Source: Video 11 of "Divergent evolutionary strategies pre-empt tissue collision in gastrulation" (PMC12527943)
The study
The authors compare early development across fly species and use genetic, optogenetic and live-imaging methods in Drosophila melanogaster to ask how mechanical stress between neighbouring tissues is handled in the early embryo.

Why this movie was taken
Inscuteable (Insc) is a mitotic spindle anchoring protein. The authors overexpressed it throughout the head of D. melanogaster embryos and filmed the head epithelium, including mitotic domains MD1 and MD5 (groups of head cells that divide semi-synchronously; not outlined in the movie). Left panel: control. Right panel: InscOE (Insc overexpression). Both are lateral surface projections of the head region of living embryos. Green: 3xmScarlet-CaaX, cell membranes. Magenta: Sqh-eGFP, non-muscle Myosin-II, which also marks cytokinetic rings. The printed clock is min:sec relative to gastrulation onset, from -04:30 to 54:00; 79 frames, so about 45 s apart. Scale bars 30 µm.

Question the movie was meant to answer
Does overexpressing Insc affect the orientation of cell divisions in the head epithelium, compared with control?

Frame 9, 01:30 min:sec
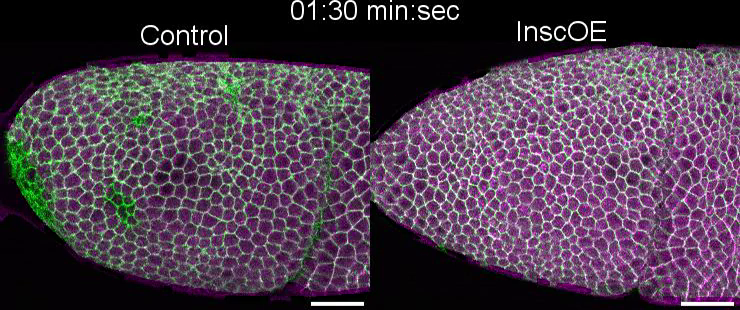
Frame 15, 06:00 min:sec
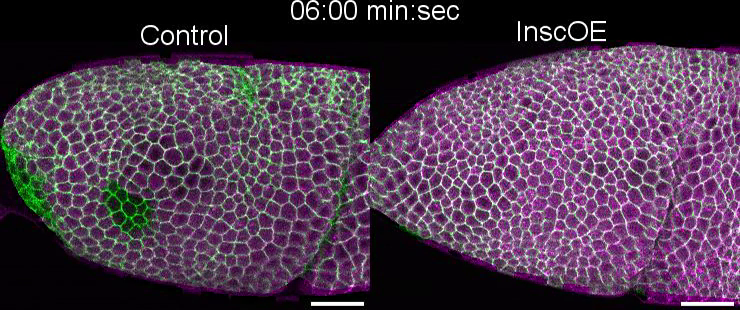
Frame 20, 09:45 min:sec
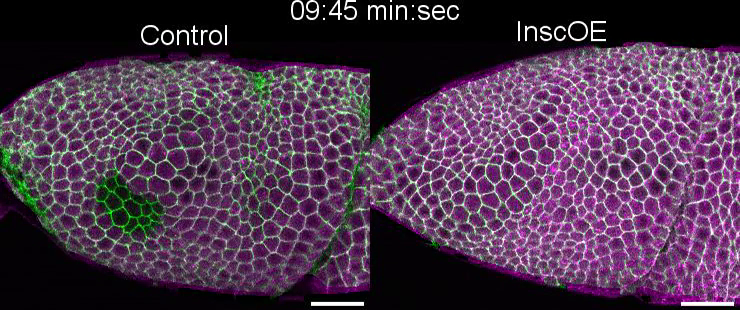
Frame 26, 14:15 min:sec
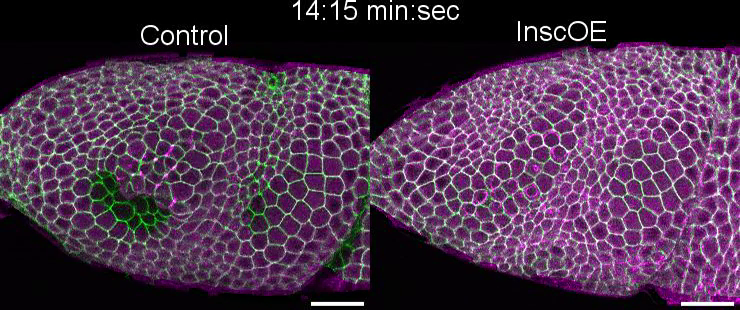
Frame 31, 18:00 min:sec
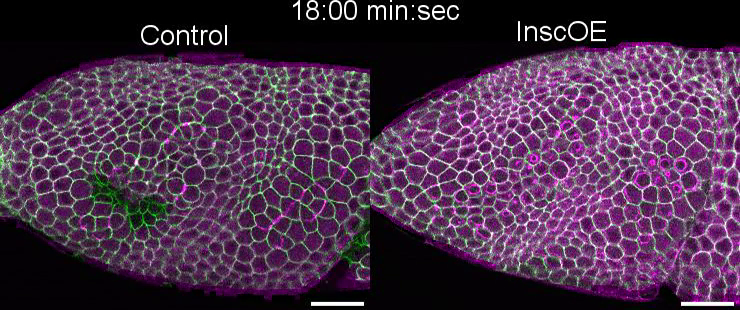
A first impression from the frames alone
A transient Sqh-poor, CaaX-rich patch grows beside the first dividing domain, then closes into a slit: a possible shallow fold. Seen: the patch starts as a few cells at about 00:00, before clear swelling or any ring. It enlarges to a group of wide, Sqh-dark cells by 09:45-12:00. It then shrinks from the side facing the dividing cells, shows crowded radiating membranes at 16:30-20:15, becomes a thin line at 23:15-28:30, and is nearly gone by 33:45-35:15. No equivalent patch is evident in the same region of InscOE. Inference: the sequence resembles a depression that forms, is squeezed by neighbouring mitotic expansion and then flattens, so it may be tissue buckling at a domain border although a cephalic furrow is present. Because it begins before cytokinesis, planar division alone cannot have started it. Main alternative: the surface projection samples deeper, Sqh-poor membrane there, perhaps from a segmentation error. Even that could reflect a real dip.

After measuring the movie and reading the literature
A short-lived dent in the fly's head
In one normal fly embryo a patch about 30 micrometres across, most likely a shallow dent, opens in the head just before nearby cells begin to swell for division and closes within half an hour; of four other normal embryos looked at, one shows a similar dark pit.

What could not be tested comes first: no cross-section of this embryo exists in the files, so the depth of the dent is unmeasured, and its cause is untested.

At the start of gastrulation the control head has not filled its shell: a Sqh-dark zone caps the anterior pole. At 00:00 a second Sqh-dark spot appears in the lower front of the head, beside what becomes the first dividing group, MD1. It grows to about 695 um2 by 10:30, narrows to a slit and falls below threshold after 24:45.

It is not a myosin pattern. Sqh falls three- to four-fold in interiors and junctions alike, while CaaX outlines stay as bright as their neighbours. The pole gap and cephalic furrow show a signature of the same sign, although CaaX there is brighter. Because the authors project the two markers with different depth settings, the channels may split where tissue leaves the envelope; that step is inference. One of four other furrow-intact controls shows a dark pit in the front-lateral head with another marker, open by 10:30 and almost closed by 22:30. A shallow real depression is the best reading, at about 80%.

The first reader is right, in the one embryo measured, that division did not start it: MD1's outline stays within 4% until 03:00, when the patch is already 243 um2. Two details fail: the cells are not wider than their neighbours, and the slit closes from both sides.

The start may be linked to the head moving into the pole gap. Five of seven embryos with a gap show a clear pit, but three of the five lack the furrow. Several measurements speak against a simple exchange: much of the gap closed before any patch, pits in Video 3 grow after the gap has gone, eveR13 loses its gap with only a tiny pit, and the Video 2 control has a gap but no clear pit. Compressive buckling from a source other than MD1 is at least as likely. The missing patch in the single InscOE embryo says nothing about Insc, since it has no pole gap in view.

The source paper describes head bucklings elsewhere for furrow loss, and its Fig. 6a control shows none. The companion paper reports small ectopic folds beside the furrow in 28 of 36 wild-type embryos. What is left as new is the position further forward, in 2 of 5 controls, and the onset before MD1 swells, in 1 of 1.

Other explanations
1. Compressive buckling, about 35% as the starter. For: border of a mitotic domain, growth with MD1 swelling from f12, pit growth in Video 3 after gap closure. Against: the patch precedes MD1 expansion by 2-3 min, so MD1 swelling cannot begin it; forward head flow or mesoderm pull could, untested.
2. Projection effect on a flat surface, about 15%. CaaX and MyoII use different settings elsewhere in the paper (deltaZ 0, offset 2-3; deltaZ 3, offset 4-5), so the channels may sample different depths. Against: coherent growth and closure over 25 min, and a pit in another embryo with one marker. Recomputing the projection was not possible here.
3. True local loss of myosin, about 5%: interiors fall with junctions.
4. Insc prevents it: cannot be tested with 1 embryo per genotype; that InscOE embryo also has no pole gap in view.
The cause percentages (pocket 30, buckling 35, other or unknown 35) assume that the dent is real.

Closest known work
PMC12527948 (opened, passages), nearest: 28 of 36 wild-type embryos (78%) form a small ectopic fold anterior or posterior to the cephalic furrow, 0.6 +/- 0.4 x10^3 um2; in btd and eve mutants folds lie between or beside mitotic domains, and mitotic expansion always precedes them. Same: a small transient fold with the furrow intact; similar size (0.7 x10^3 um2 here, measured differently). Left as new: further forward than the head-trunk boundary (2 of 5 controls), and onset before MD1 expansion (1 of 1 measured). PMC12527943 (source, opened): head buckling elsewhere without the furrow. PMC9262390 (opened, passages): oriented MD1/3/5 divisions; cites Ko et al. 2020 for mitotic entry giving ectopic folds; no such dent in the passages returned. PMC6509404: seen in search only, not opened.

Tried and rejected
'Wide' cells (segmentation: not wider). Closure from the MD1 side (both sides move). Selective myosin loss (interiors fall as well). Insc suppresses it (n=1 each, confounded by pole gap). A simple exchange of pole gap for patch: f7-f21 areas nearly cancel, but 435 um2 of gap went before any patch, Video 3 pits grow after the gap is gone, and eveR13 loses its gap without a pit above threshold. Absence of pits in gap-free embryos as support: dropped as weak, since 8 of those 9 panels (Video 5 six, Video 4 two) show CaaX only. The dark-area threshold missed the eveR13 pit seen by eye, so null results do not exclude shallow dips. MD1 swelling was not measured in the Video 3 control, so the early onset is not replicated.

